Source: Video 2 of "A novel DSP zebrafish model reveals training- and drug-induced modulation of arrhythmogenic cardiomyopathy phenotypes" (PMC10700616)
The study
The authors mutate the two zebrafish desmoplakin genes, dspa and dspb, and examine the heart, cell signalling, and the effects of physical training and Wnt-modulating drugs in larvae and adults.

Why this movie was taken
It is one of two movies (Videos 1 and 2) that go with measurements of heart size and function made with the pyHeart4Fish imaging software. The printed file name, "M-dsp0054.avi", suggests a Dsp mutant, probably the double heterozygote dspa+/-; dspb+/-, but the caption does not confirm this. The heart is probably shown by the myocardial EGFP transgene Tg(tg:EGFP-myl7:EGFP), at about 3 days post fertilization; neither is stated for this movie. The image appears in false colour, apparently dark purple for low signal to yellow for high. Single panel: the software's cyan box is labelled ventricle and its red box atrium, each with a printed area in µm². The dashed inner boxes are not explained. The printed clock runs at about 0.01 s per frame, from 0.01 s to 0.92 s in the usable part. Scale bar 50 µm.

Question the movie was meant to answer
How large are the atrium and ventricle in this fish, and how does each chamber contract over time?

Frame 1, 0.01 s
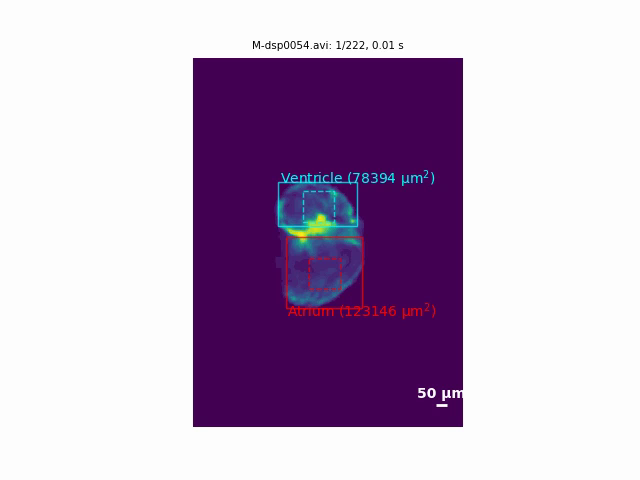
This is a two-chambered zebrafish heart: the atrium receives venous blood and passes it through the atrioventricular canal into the ventricle, which ejects it to the outflow tract. In a normal larva each beat starts in pacemaker cells at the venous pole, crosses the atrium, pauses at the canal, then spreads through the ventricle, so the chambers contract in turn. Cardiomyocytes must stay attached while pulling on one another; desmoplakin helps by tying desmosomes to the desmin filaments. The recording asks how this heart, probably a Dsp mutant, fills and squeezes.

The signal, probably myl7-driven EGFP, marks the muscle. Both chambers look expanded, with brighter rims where the thin wall is seen edge-on around a dim interior. The atrium is the larger and dimmer, consistent with its thinner myocardium. Muscle signal peaks where the chambers meet, probably because ventricular base and canal wall overlap in projection; this need not mean higher expression per cell. The ventricular base bulges toward the atrium and the atrial wall looks smooth and slightly smeared, so the atrium could be in motion, squeezing blood into a filling ventricle, but one frame cannot fix the phase. The printed areas (123,146 and 78,394 µm²) correspond closely to ellipses filling the boxes and are large for a 3-day heart, so they are uncertain as true chamber sizes and cannot by themselves show dilation.

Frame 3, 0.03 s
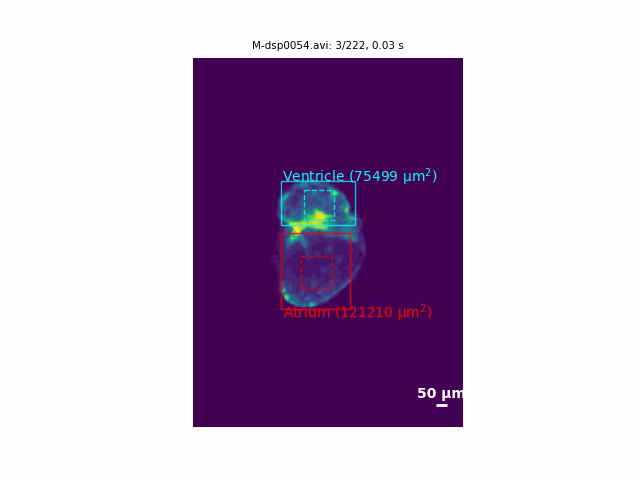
The ventricle is probably contracting while the atrium re-expands and fills. Within 0.02 s the ventricular side walls draw slightly inward, the chamber face brightens and the base lifts away from the atrium, so the broad band of muscle signal at the junction narrows on one side to a pinched neck, probably the atrioventricular canal. Shortening cardiomyocytes would thicken and brighten the ventricular wall this way, and they would pull the canal toward the ventricle and stretch the atrium lengthwise. The atrium fits this: its wall bulges a little farther outward, cell-scale spots come into view and its face dims by more than a third, as expected if the same myocardium spreads thinner, though a focus change could add to this.

This suggests the first frame caught the ventricle near the end of filling, with the atrium still contracted. Three frames make this provisional. The printed ventricular area goes up before it falls (80,827, then 75,499 µm²), probably because its box at first misses the bulging base and then takes in more of it as the base recoils. The atrial value drops slightly because its box now leaves out the bulging wall.

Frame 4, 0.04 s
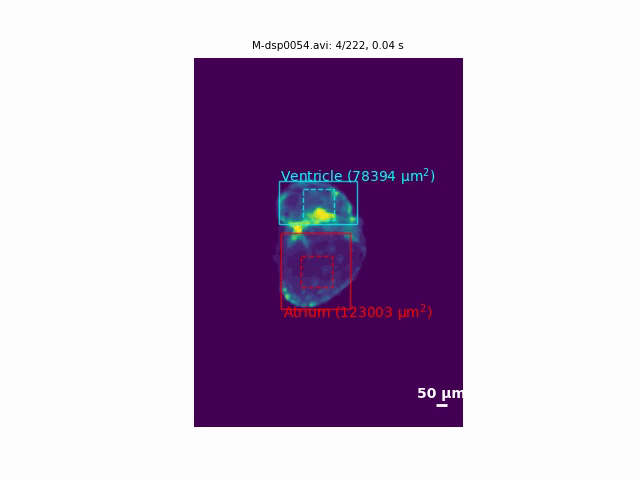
The ventricle has probably passed its tightest squeeze and is starting to relax. Its side walls move back out and the muscle signal over its face begins to fade, as expected when a thickened wall thins again. The base is still recoiling away from the atrium, so the canal has not yet settled. The strong muscle signal at the base gathers from an irregular band into a compact mass, and its atrial-side fringe clears to leave a dim strip between the chambers, bridged by the persistent neck at the probable canal. Wall rotating or folding into overlap would concentrate signal at that spot; brighter muscle there is not needed.

The atrium stays expanded with little change, so it is probably resting and taking in venous blood while the ventricle lengthens again. The squeeze that has just passed was shallow in this view, and blood itself is not labelled, so ejection is inferred from the wall. The printed ventricular area rises to 78,394 µm² as its box widens with the side walls. It matches the first frame's value exactly although the base lies in a different place, so it does not track the base.

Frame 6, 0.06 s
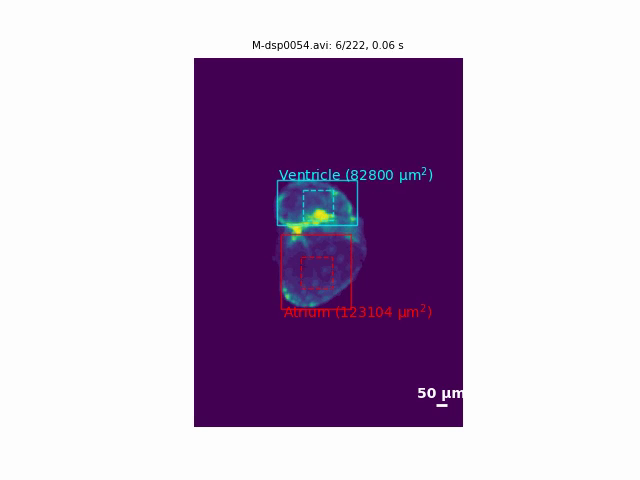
The ventricle is relaxing and probably refilling. Its outer wall on the side of the probable canal moves a little outward, the opposite wall holds nearly still, and the muscle signal over its face keeps fading as the wall spreads. The base stops rising and settles slightly back toward the atrium. The change is small but runs the same way in successive frames, which supports relaxation after the squeeze seen at 0.03 s.

The atrium remains broad and thin-walled, with no inward wall movement and its cell-scale spots sharp, so an atrial contraction is not visibly driving this filling. Passive flow through the canal could, or elastic recoil of the ventricular wall; a slight rotation of the heart cannot be excluded from one view. The muscle signal massed at the base shrinks a little, consistent with less wall overlap. The printed ventricular area rises to 82,800 µm², in the same direction as the outline, while the atrial value barely changes.

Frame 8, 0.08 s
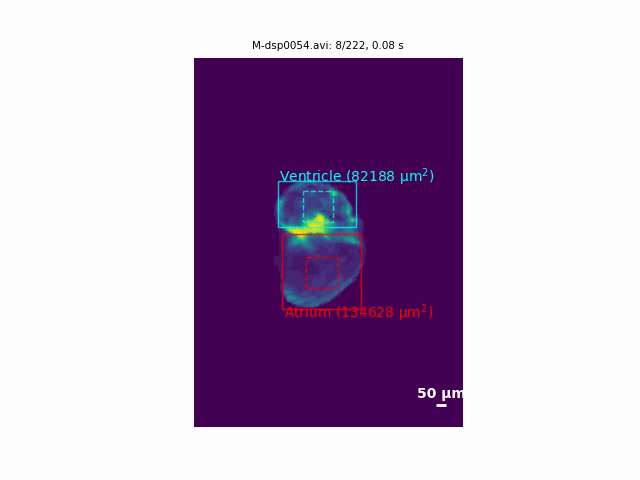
The atrium is contracting, which carries the heart from passive filling into active filling of the ventricle. Its free wall, finely spotted at 0.06 s, becomes a broader, brighter and smoother band, its face brightens by about half on the display scale, and its outer side draws slightly inward. Shortening cardiomyocytes would thicken a thin wall this way, and fast movement would blur cell-scale spots, though a focus shift could do the same.

The junction fits this reading: the ventricular base settles toward the atrium, and the dim strip between the chambers partly closes as the pinched neck merges into a continuous band of muscle. Atrial muscle pulling on the canal would lengthen the ventricle as blood enters. The ventricle's side walls barely move and its face stays dim, so it is not yet squeezing. The order is therefore the expected one: the atrium acts while the ventricle is relaxed.

The printed atrial area rises to 134,628 µm² because the box now takes in more of the outer wall; the atrium itself has not enlarged.

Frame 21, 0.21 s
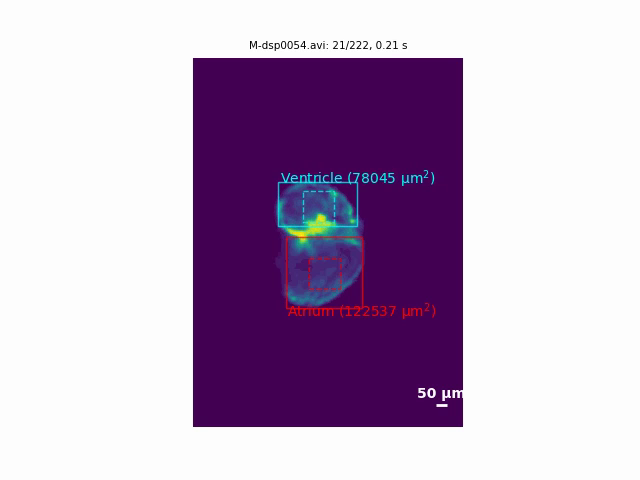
The heart has come round to atrial contraction again, two beats on, so its rhythm looks regular and each atrial shortening is followed by one small ventricular movement. The atrial wall is again smooth and the junction again a continuous band of muscle, as it was in the intervening beat at 0.14 s. In between, the cell-scale spots and pinched neck returned while the atrium re-lengthened. Because the venous end stays nearly still while the ventricular base moves toward it, atrial cardiomyocytes are probably shortening the chamber and drawing the canal over incoming blood.

After each atrial contraction the ventricle narrowed, mainly on its canal side, and its face brightened as the base lifted; it then widened and dimmed. This is the contraction and relaxation of the ventricular wall, about two frames behind the atrium. Its squeeze is shallow in this view, but motion in depth is hidden.

One cycle takes about 0.07 s by the clock, roughly 15 beats per second; larval zebrafish usually manage 2–3, so the clock probably does not give real time. The lower printed atrial area (122,537 µm²) partly reflects a box that omits more of the side wall.

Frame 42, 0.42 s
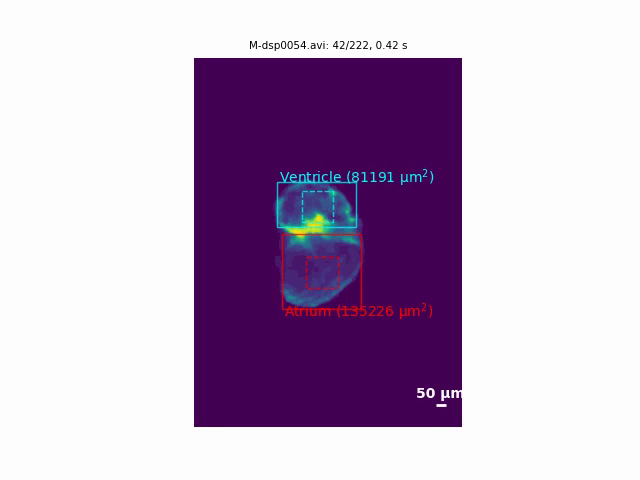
The heart still beats with the atrium leading and the ventricle following, now about three cycles on, with no visible change in either chamber's outline at matching phase. Atrial shortening is brief: the spotted wall smooths, its outer side draws in, and the ventricular base is carried toward the venous end. The base then recoils and the ventricle narrows while the atrium bulges out again, as expected if excitation crosses the canal after a delay. For the rest of the cycle, over half of it, the atrium hardly moves, its spots (probably individual cardiomyocytes) stay sharp, and the ventricle widens slightly, probably relaxing and refilling.

No dropped beat or progressive dilation appears, but so few beats cannot exclude an arrhythmia. The printed atrial area is misleading: with the atrium expanded it is often about 118,000–123,000 µm², because the box cuts off the bulging wall, and with the atrium contracting it can read either about 134,000 or only 122,000–126,000 µm². It does not follow the chamber's real shortening.

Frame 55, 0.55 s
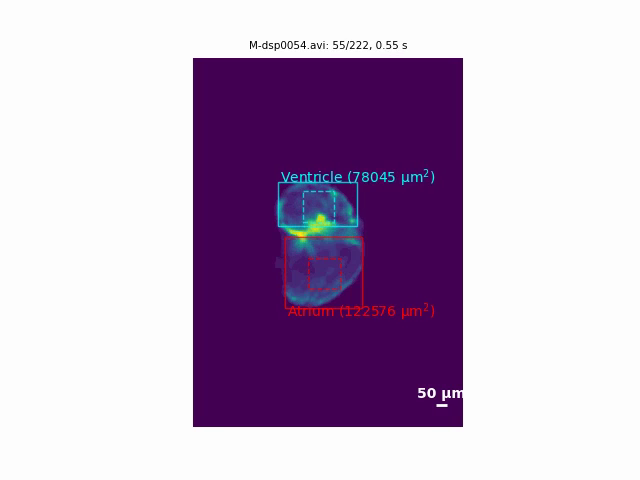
The heart keeps its steady atrium-then-ventricle beat, with no visible lasting change in size or shape over the nearly two cycles since 0.42 s. The current frame catches a slightly earlier point in atrial contraction than at 0.42 s, nearer its peak: the cell-scale spots have blurred, the free wall has drawn in, and the ventricular base and canal lie slightly farther toward the venous end, with the canal still showing its flared neck. By the phase seen at 0.42 s the base had probably begun to spring back. In the preceding beat, the ventricle narrowed as the atrium bulged back out, then widened gradually before the next atrial contraction. Excitation is therefore probably still crossing the canal one-to-one, despite any loss of desmoplakin.

With only about seven frames per beat, the ventricle's tightest squeeze could fall between frames, so its shallow motion does not establish weakness. The printed atrial area, 122,576 µm² with the atrium shortening, is no larger than with it expanded, so it again misses the atrial stroke. The ventricular value, 78,045 µm², leaves out the base sinking below its box.

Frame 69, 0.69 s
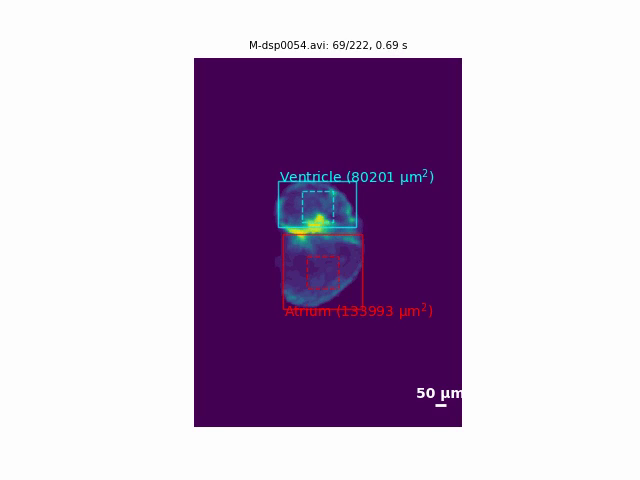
The heart has completed two more atrium-then-ventricle beats with no lasting change in either chamber's size or shape, so conduction still looks one-to-one and the muscle shows no progressive stretching. The current frame again catches atrial contraction: the cell-scale spots have blurred, the outer wall has drawn in, and the ventricular base bulges toward the atrium, much as at 0.55 s. The small difference in base position probably reflects sampling each beat at a slightly different phase, not weaker contraction.

In the beat leading here, the ventricle narrowed and its base recoiled as the atrium re-expanded, then it widened slowly until the atrium fired again. Emptying is therefore quick and refilling takes most of the cycle.

The printed ventricular area follows this part of the beat: it falls to 74,895 and climbs to 85,586 µm², in step with the outline. That swing of about 12% is not an ejection fraction, because the box misses the displaced base and motion in depth.

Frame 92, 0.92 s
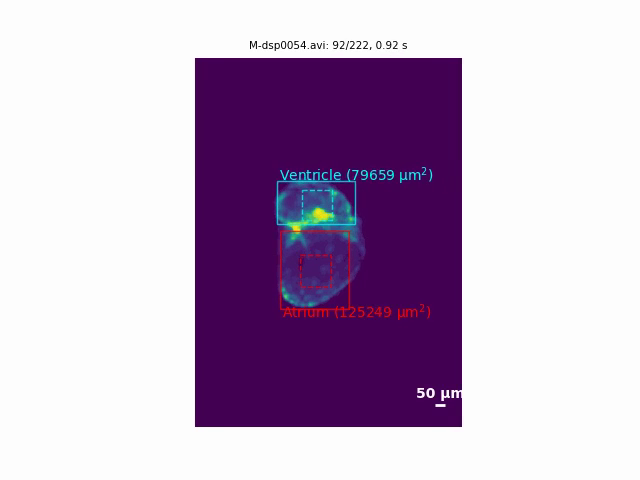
The ventricle is probably in early relaxation, just past its tightest squeeze, while the atrium has re-expanded to refill from the venous side. About three more beats have run since 0.69 s. In the latest, the atrial wall blurred and drew in as the ventricular base was carried toward it. The base then recoiled, and the ventricle narrowed while its face brightened. Now its side walls are moving out again and the face is dimming, with muscle signal gathered compactly at the base and the cell-scale atrial spots sharp. The compact base therefore marks the start of relaxation, as at 0.04 s.

The ventricle's printed area again dips (84,022 to 75,146 µm²) and recovers, so its visible excursion is reproducible, though shallow in this view. The atrial value reads about the same contracted (126,748) and expanded (125,249), so it misses the atrial stroke. Conduction still looks one-to-one, with no lasting dilation. The squeeze and base movement never grow deeper in any beat, but nothing in this recording alone shows whether that shallowness comes from desmoplakin loss, the viewing angle or this fish's condition.

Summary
This two-chambered zebrafish heart works as a pump in series: the atrium contracts, the canal region is drawn toward the venous end, the ventricle contracts, and both then refill. From 0.01 to 0.92 s the sequence repeats about thirteen times, roughly every 0.07 s by the printed clock, with no missed beat; the rest of the file, to 2.22 s, keeps the same rhythm. The first frame matches 0.21 and 0.55 s, so it caught atrial contraction. In that phase the atrial wall smooths and the ventricular base bulges atrially. The base then recoils and, about two frames later (0.03 s), the ventricle is at its narrowest and its wall brightest; by 0.04 s, and again at 0.92 s, the ventricle is probably relaxing. Slow ventricular widening fills most of the cycle. Myocardial shape at matching phases is almost unchanged, so the tissue shows no progressive stretching. Excitation probably crosses the canal one-to-one, although only motion is recorded, not electrical activity.

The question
Partly answered. The atrium is larger than the ventricle, with printed areas of roughly 118,000–136,000 against 75,000–86,000 µm². These values match ellipses drawn inside the boxes and look too large for a 3-day heart, so absolute size is unreliable; the atrial box also cuts off wall and misses the atrial stroke. The atrium contracts briefly (0.01, 0.21, 0.55 s), and the ventricle follows with a shallow narrowing (0.03 s) before widening (0.04, 0.92 s).

The companion movie, named as a wild-type fish and analysed the same way, gives a comparison. There the ventricular area swings by about 28–30% in a beat, against about 12% here, and the atrial area by about a third; the ventricular base moves roughly three times as far. Its atrium and ventricle print smaller, and it beats every 4.3 frames, against 6.7 here. If the frame rates are equal, this heart beats about a third more slowly, squeezes less and is larger. That direction fits the slow heartbeat and reduced contractility reported after knockdown of desmosomal genes, desmoplakin among them, in zebrafish [PMC9966228]. It is one fish of each kind, at slightly different viewing angles and without a stated frame rate, so a desmoplakin effect is suggested, not shown. True rate, ejection fraction and peak contraction speed are not established, because the clock implies about 15 beats per second here and over 20 in the wild type, both implausible, and each beat has about seven frames.

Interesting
1. The ventricular base moves like a piston while the venous end stays nearly still. Atrial shortening may help fill the ventricle by shifting the canal as well as by pushing blood. The wild-type heart does this too, with a longer stroke. The motion is clear; its contribution to filling is a guess. Fast light-sheet imaging with labelled blood cells could measure it.

2. Muscle signal concentrates at the junction and changes from an irregular band to a compact mass each beat. It could be folded, overlapping ventricular base and canal wall, or locally thicker or brighter muscle. I favour overlap, with moderate confidence, since the wild-type heart also has a bright junction. Confocal stacks of a stopped heart, with a nuclear marker and a canal marker, would separate these.

3. Discrete spots in the atrial wall blur during contraction and return each beat. They are not evident in the wild-type movie, whose atrial wall looks smooth, but focus may differ. They may be individual cardiomyocytes with uneven reporter levels, or gaps and thickness differences in the wall. Confidence is low. Membrane labelling with desmosome staining, compared between siblings and mutants, would show whether cell contacts are altered.

